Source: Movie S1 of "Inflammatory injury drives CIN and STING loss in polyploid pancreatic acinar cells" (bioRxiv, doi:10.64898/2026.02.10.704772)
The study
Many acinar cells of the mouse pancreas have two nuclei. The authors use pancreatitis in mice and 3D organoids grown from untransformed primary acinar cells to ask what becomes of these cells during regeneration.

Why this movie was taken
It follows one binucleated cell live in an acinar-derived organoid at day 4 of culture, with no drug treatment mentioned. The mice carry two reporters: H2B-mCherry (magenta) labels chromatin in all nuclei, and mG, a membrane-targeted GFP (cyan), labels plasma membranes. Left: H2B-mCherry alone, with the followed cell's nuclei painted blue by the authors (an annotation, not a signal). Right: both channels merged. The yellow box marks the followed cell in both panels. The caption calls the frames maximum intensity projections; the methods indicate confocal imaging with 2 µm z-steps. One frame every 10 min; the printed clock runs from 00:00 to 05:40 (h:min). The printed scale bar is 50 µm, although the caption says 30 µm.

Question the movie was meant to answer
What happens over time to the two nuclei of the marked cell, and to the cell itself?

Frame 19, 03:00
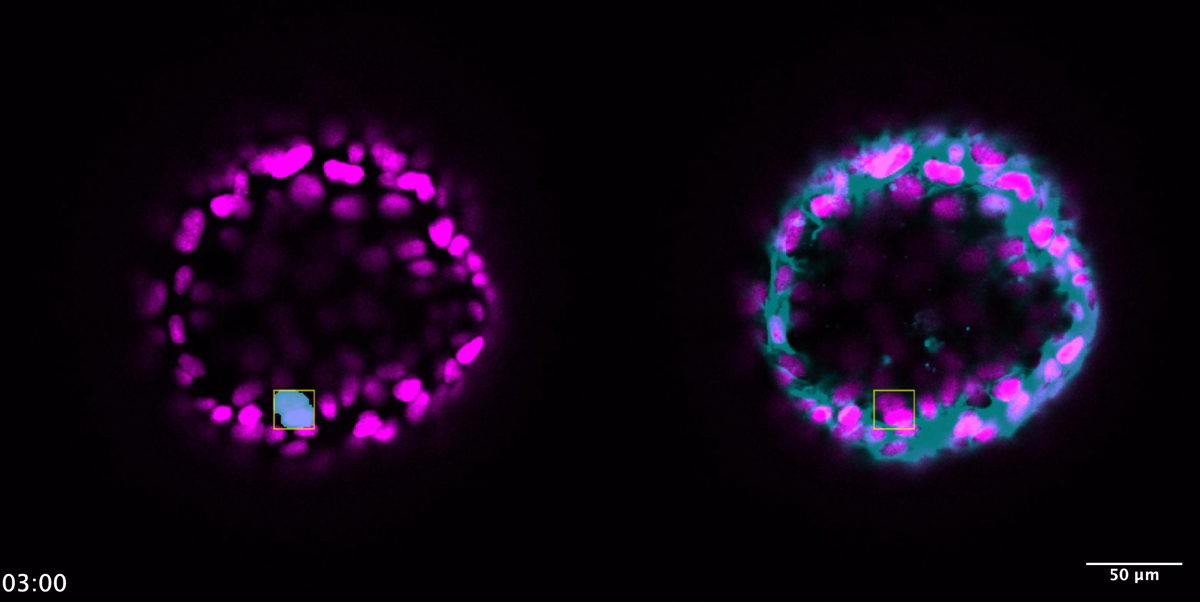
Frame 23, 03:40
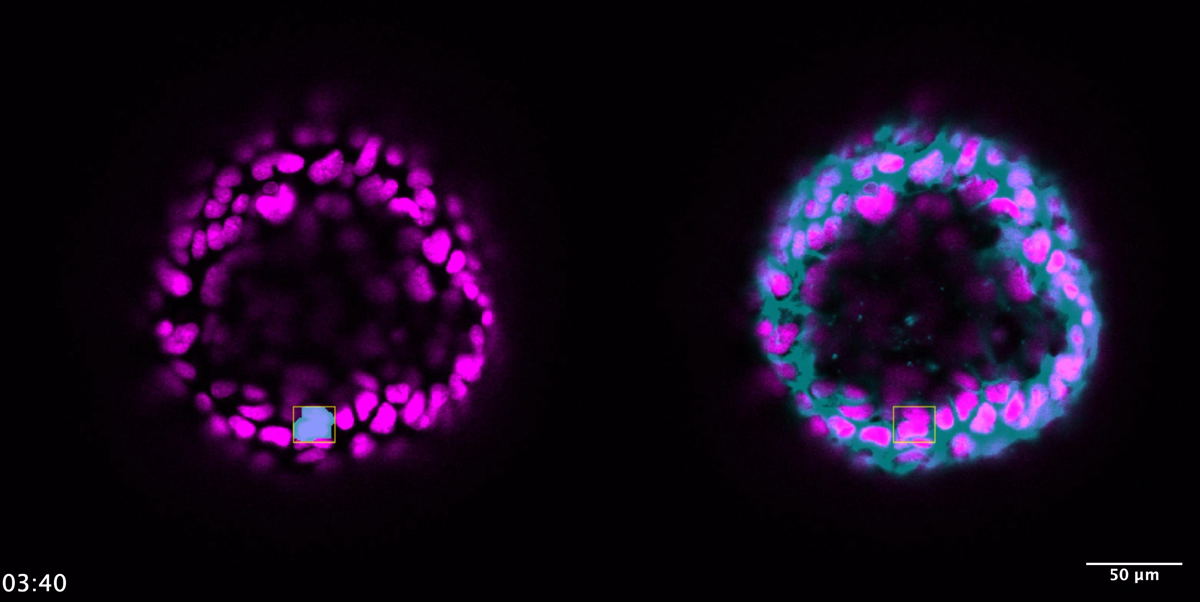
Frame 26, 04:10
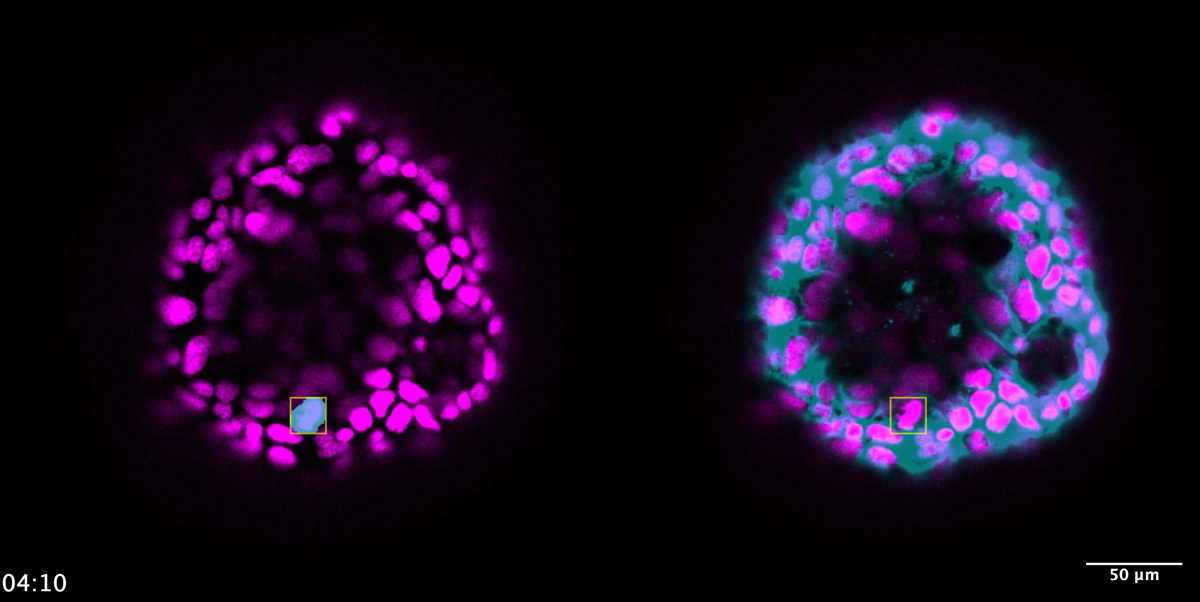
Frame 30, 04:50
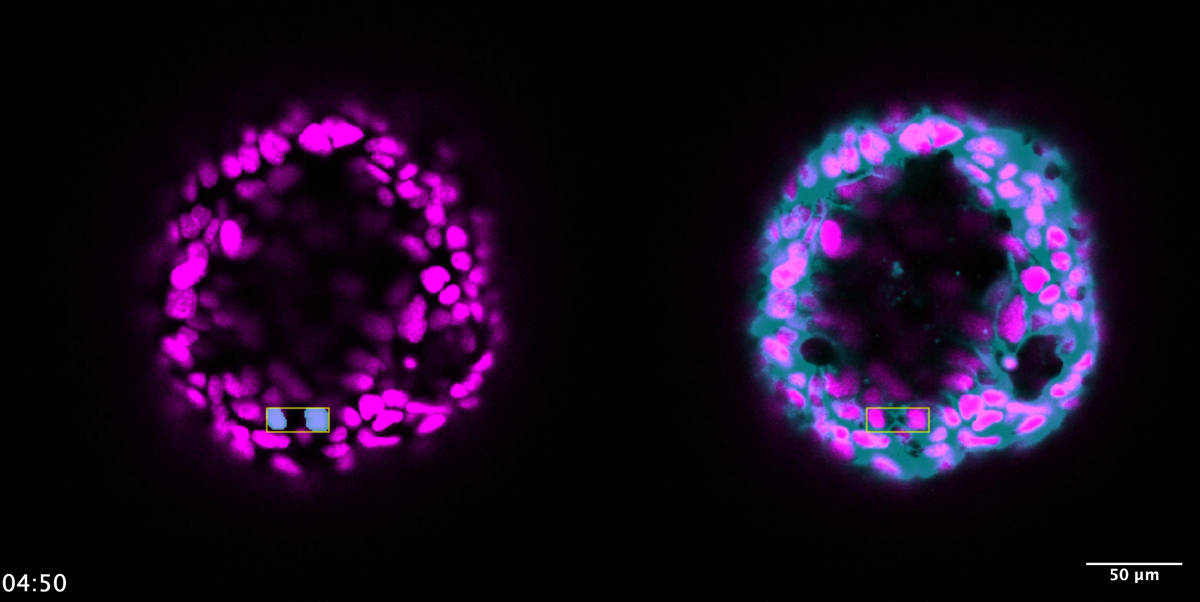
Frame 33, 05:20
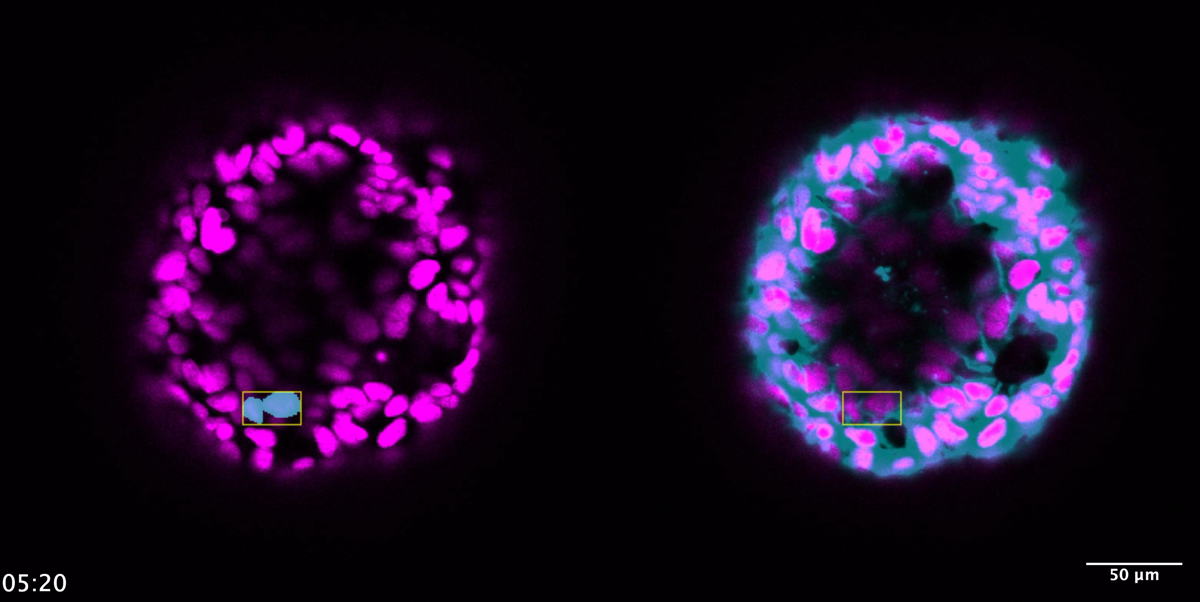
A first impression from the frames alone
Both nuclei of a binucleated cell condense together, share one plate and give two nuclei separated by membrane. Seen: two smooth, touching nuclei (03:00-03:50) become one granular mass at 04:00, a compact bar at 04:10-04:30 and two masses at 04:40. From 05:00 a thin mG line lies between the new nuclei, where none was visible before mitosis. Known: after envelope breakdown in a shared cytoplasm, chromosomes from both nuclei can be captured by one spindle. Inference: the cell leaves the binucleated state as two mononucleated daughters with doubled, mixed genomes. The two nuclei also appear to condense within the same 10 min interval, which fits shared cytoplasmic mitotic control. This is the central event the movie was made to show, so it matters more than it surprises.

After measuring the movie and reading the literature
A two-nucleus pancreas cell divides into two daughters
In a mouse pancreas organoid, the two nuclei of one followed cell give way to a single chromosome plate and then to two nuclei with membrane between them, which is what the authors report for this same cell.

First, what could not be tested. Whether every chromosome of both nuclei enters the plate, whether the genomes mix, and whether each daughter has doubled content need the z-stack, unclipped H2B or marked nuclei. None is in this file. The film also ends an hour after anaphase.

What is seen, in 1 of 1 marked cell, matches the first reader. Two touching nuclei, the upper dimmer, come into focus around 03:00 and overlap in projection by 03:30. At 04:00 there is one granular mass, at 04:10-04:30 one bar (17.6 by 8.7 um at 04:30), and at 04:40 two masses. By eye no other chromatin stays beside the bar in the displayed image.

The membrane reporter agrees, with reservations. Between the original nuclei there is almost no ridge (-5 to +8 grey levels); between the daughters it is 74 at 04:40 and 42 at 05:20. The furrow therefore shows two frames earlier than the reader said. But about 26 of 43 neighbouring nuclear pairs elsewhere also lack a strong ridge, so the missing line does not prove a single cell. A second test, a membrane border around the whole pair, was void because its peaks fell on the printed yellow box. Simultaneous condensation is visible by eye, but only the lower half shows a measured jump in granularity. Plate length is no greater than in an unmarked division.

In the other movies, 6 of 6 traced events in 5 movies go from a nuclear pair to one mitotic figure or spindle. In S6 well-separated nuclei condense together and converge. Only 1 of 6, S4, clearly ends in two lasting separate daughters; S2 and S8 give three masses. These are author-chosen examples and two more S6 annotations were not traced, so no frequency follows.

None of this is new. The text states that both nuclei condense into a single plate and give two mononucleated cells, citing this movie. Figures 1E and 2D show this cell, Figure 1F plots the timing, and Figure S3A shows a furrow regressing in another cell. I did not open Figure 3, which covers the S6 divisions. Bipolar division of binucleated cells has been filmed elsewhere (PMC5355243). The event is real; shared division of this one binucleated cell is the likely reading (88%); genome mixing and doubling are untested; interest as a new finding is low.

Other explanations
1. Two neighbouring cells overlap in projection and only one divides, the other leaving the plane. About 8%. For: unequal brightness, 2 um z-steps with a 20x objective, organoid rotating through focus, weak membrane test. Also, marked anaphase masses are 12.9 and 10.9 um long against 12.7 and 11.2 um in an unmarked division, so size does not show a doubled set. Against: by eye no nucleus is left beside the plate at frames 26-28; authors annotated both nuclei from their data.
2. One lobed nucleus rather than two. About 4%. For: overlap from frame 22. Against: two unequal bodies at frames 18-21 and two outlines in Fig 1E.
3. Later furrow regression, a different outcome compatible with the main explanation. Not excluded after 05:40: the nuclei come closer at frames 32-35 and the paper shows regression in another cell (Fig S3A). A ridge persists to frame 33 (excess 42).
4. Painted mask or display artefact. Rejected as cause of the sequence: it is seen in the unpainted panel. Clipping does limit intensity measurements.

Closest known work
Nearest: the source preprint 10.64898/2026.02.10.704772 (opened passages and figures): same cell, same conclusion. What is left as new: nothing of biological weight, only a furrow time of 04:40.
PMC5355243 (opened): long-term live imaging plus FISH of human bronchial and mesothelial cells. Same: binucleated cells divide bipolarly or multipolarly. Differs: cell lines, binucleation raised by asbestos.
PMC7843634 (opened): proliferating polyploid hepatocytes; serially transplanted tetraploids are mostly mononucleated, naive ones differ. Differs: liver, no live plate shown in passages read.
PMC9409051 (opened): review of hepatocyte polyploidy, background.
PMC3192148 (opened): ploidy and centrosomes of binucleated hepatocytes by FISH, fixed cells.
PMC7994546 (abstract only): ploidy dynamics in liver.
Searches 22-25, 35 and 36 returned no other pancreas movie of this event; that covers six searches of open-access titles and abstracts only.

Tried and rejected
- Continuous membrane border around pair and plate: withdrawn, the peaks coincide with the top edge of the printed box.
- Ploidy from H2B area or intensity: clipping and focus prevent it; plate lengths do not differ from an unmarked division, though that division may itself have begun with two nuclei.
- Missing membrane as proof of binucleation: fails as a specific test, 26 of 43 control pairs also lack a strong ridge.
- Synchronous condensation: measured in one half only; supported by eye in 2 of 2 traced S6 events.
- Unmarked division, upper right, frames 11-14: two touching nuclei, multi-lobed figure, two plates. A possible second case, but a faint line between the nuclei at frame 12 and focus changes leave its origin open. Not counted.
- Lower-left unmarked division, frames 12-15: origin unclear. Not counted.

